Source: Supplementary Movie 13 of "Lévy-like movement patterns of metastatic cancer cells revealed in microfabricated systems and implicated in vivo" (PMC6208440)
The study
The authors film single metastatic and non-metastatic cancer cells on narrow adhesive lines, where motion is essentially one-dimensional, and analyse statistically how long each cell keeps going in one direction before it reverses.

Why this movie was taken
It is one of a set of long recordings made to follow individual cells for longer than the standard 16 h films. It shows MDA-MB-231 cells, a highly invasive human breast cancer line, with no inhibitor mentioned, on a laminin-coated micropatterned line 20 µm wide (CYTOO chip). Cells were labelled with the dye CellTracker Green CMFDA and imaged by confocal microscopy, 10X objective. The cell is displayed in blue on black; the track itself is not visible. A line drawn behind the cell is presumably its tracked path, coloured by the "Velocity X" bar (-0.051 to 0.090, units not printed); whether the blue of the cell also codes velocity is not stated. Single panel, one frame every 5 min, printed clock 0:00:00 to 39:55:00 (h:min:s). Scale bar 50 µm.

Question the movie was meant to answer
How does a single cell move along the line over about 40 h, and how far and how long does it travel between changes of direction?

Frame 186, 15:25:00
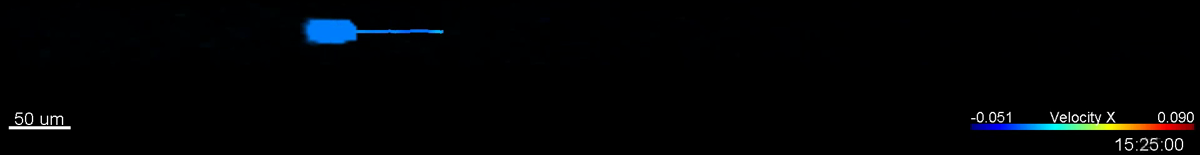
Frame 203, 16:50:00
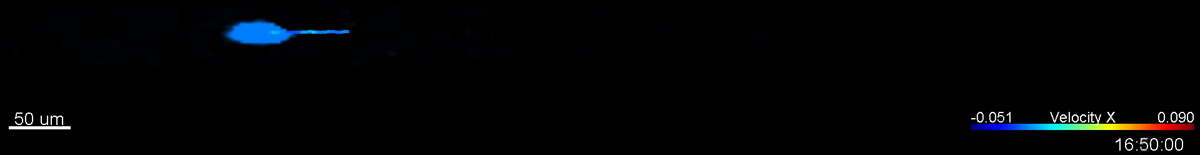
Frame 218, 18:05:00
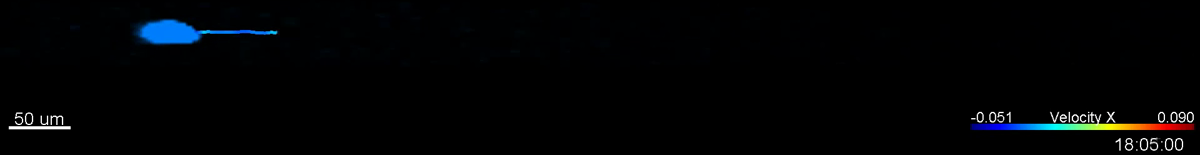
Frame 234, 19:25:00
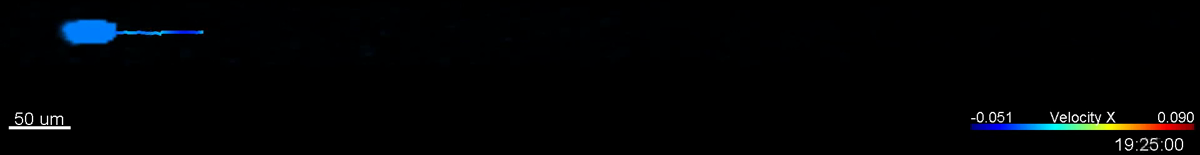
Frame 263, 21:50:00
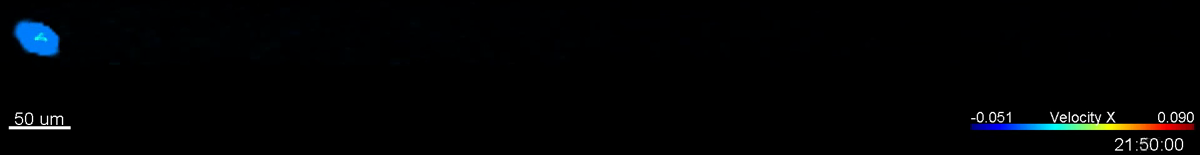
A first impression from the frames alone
The same piece of line disturbs the cell on three passes, so some pauses and reversals may be tied to place rather than spontaneous. Seen in the frames, with positions estimated from the body and the notes' distances. On the first pass, smooth gliding gives way here to the largest rear holds of the 15 h run (15:25-16:50, cell up to 67 µm long). On the second pass, in the opposite direction, the cell turns back near 25:40 at about 360 µm. On the third pass (about 28:30-30:10) it slows, back-steps, and its front collapses near 29:25. The 27:10 turn also lies close to 470 µm, where the first run slowed at 17:30-17:50. The notes treat the 25:40 and 27:10 reversals as internal because the cell had crossed those points before. Crossing a place once does not exclude a local defect in the laminin, or retraction fibres and matrix the cell itself left during its strong rear holds. Inference: persistence times here may mix intrinsic polarity loss with substrate memory. With so many pauses, chance overlap is a real alternative.

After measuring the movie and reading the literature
Repeated trouble spot for one cell not established
One breast cancer cell crawling along a narrow line stretched, turned and slowed in roughly the same 60 µm stretch on three visits, but most tests find the overlap no better than chance, and with one cell and tests blind to weak effects a small local cause cannot be ruled out.

Two tests that would decide the question cannot be run on this movie: the laminin is not imaged, and no second cell crosses the stretch. What follows concerns one cell and three visits.

The events are real. Tracking all 480 frames shows that on its leftward journey the rear stuck and the cell stretched to 60-66 µm near 387-395 and 422 µm from the start. On the way back it turned at 386 µm. On the third visit it slowed at 400-440 µm and stepped back about 12 µm. The shared zone is therefore about 385-440 µm, not 350-410 µm, and it saw a stretch, a turn and a slowdown, once each. The first crossing was not slowed.

Most tests do not beat chance. Where the cell lingered on visits one and three is unrelated (r = 0.00, p = 0.61). A search for any shared site gave p = 0.165 for slowness and 0.13 for slow-or-long.

Some results lean the other way. The length-only search gave p = 0.03, one of three scores and uncorrected. Visits one and two agree in three of six versions (p about 0.02); trimming the turn removes this, but also removes the ground in question. The longest rear hold nearby and the next visit's front limit coincide; chance gives that 13% of the time for holds this long, 77% for any hold of 20 min or more. The correlation would miss an added delay of 40 min or less.

The cell was long from about 22:35 to 29:05 and compact afterwards, so part of the elongation may be a state in time; this was not separated from place.

After the first visit, the background at the stretch was higher than on other ground (0 of 24 bins reached its maximum), but it declined smoothly with no peak at the site. A sharp bright residue is absent; faint or unlabelled material is not excluded. In Movie 14, 1 of 9 pairs of runs agreed; Movie 15's 2 pairs did not, with almost no power.

The source figures I viewed plot trajectories and persistence times but do not align events by place. The nearest opened paper, PMC8257581, shows MDCK footprints that turn cells at the edge of visited ground; both turns here are inside it.

I conclude that the events are seen, the place-bound cause is not supported, and chance overlap is the best explanation (about 70%). Several cells crossing labelled laminin would settle it.

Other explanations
1. Local laminin defect, about 12%. For: rear and front edges match at about x 342-357 px on visits 1 and 2, and the visit-3 front stalled at about 333-335 px. Against: visit 1 did not slow; visit 3 went on across. Not imaged, so untested.
2. Material left at the cell's own rear holds, about 10%. For: cells can leave functional footprints (PMC8257581). The signal left at x 250-429 px after visit 1 is higher than on other ground (mean 2.64, max 3.10, against 1.37 and 2.27; 0 of 24 other bins reach 3.10). But it falls almost smoothly from x 250 to 890 px with no peak at the site, as a background gradient would, and a 2-grey-level implant reached 3.6. A sharp fluorescent residue of that size is therefore absent; a fainter one (a 1-level implant gave 2.86) is not excluded, nor is unlabelled matrix. The same measure finds Movie 14's visible fragment (10.6). The published effect turns cells at the edge of visited ground; the 386 and 495 µm turns are inside it (2 of 2).
3. Stage drift or segmentation error, about 8%. No duplicate frames, but there is no fixed landmark to check drift, and fading reduces late cell area.

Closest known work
PMC8257581 (opened by passages): MDCK cells on 20 µm fibronectin lines leave fibronectin and laminin footprints, run within visited ground and reverse at its edges. Same: 1D line, substrate memory as the idea. Different: cell type, coating and turn location; here 2 of 2 questioned turns are inside visited ground. What would be left as new, a fixed interior trouble spot, is not established.
PMC6208440 (source, opened): same cells, statistics without position.
PMC5674152 and PMC11473597 (search results only, not opened): retraction fibres and migrasomes left behind by cells.

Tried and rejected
Dwell correlations with shifted and flipped nulls; 60 µm sliding windows; three-pass rank scan; run pairs in Movies 14 and 15 with power by implant; residue search; chance of edge coincidence. My earlier statement that no residue remained was too strong: the site's background is raised, though as a smooth gradient. My earlier count of two sister movies was too strong: Movie 15 has almost no power. The visit 1/visit 2 match (p about 0.02, 3 of 6 versions) is not taken as proof: 41 smoothed bins, ending at the turn. Movie 14's visible fragment: the cell slowed to 42 µm/h about 85 µm before its first place, passed it at 96-159 µm/h and slowed to 32 µm/h about 66 µm after, and the fragment appeared to shift; not interpretable. Movie 13's pause near its start point (35:00-35:40, 9-43 µm/h) was followed by two similar pauses on new ground (37:40, 39:00).

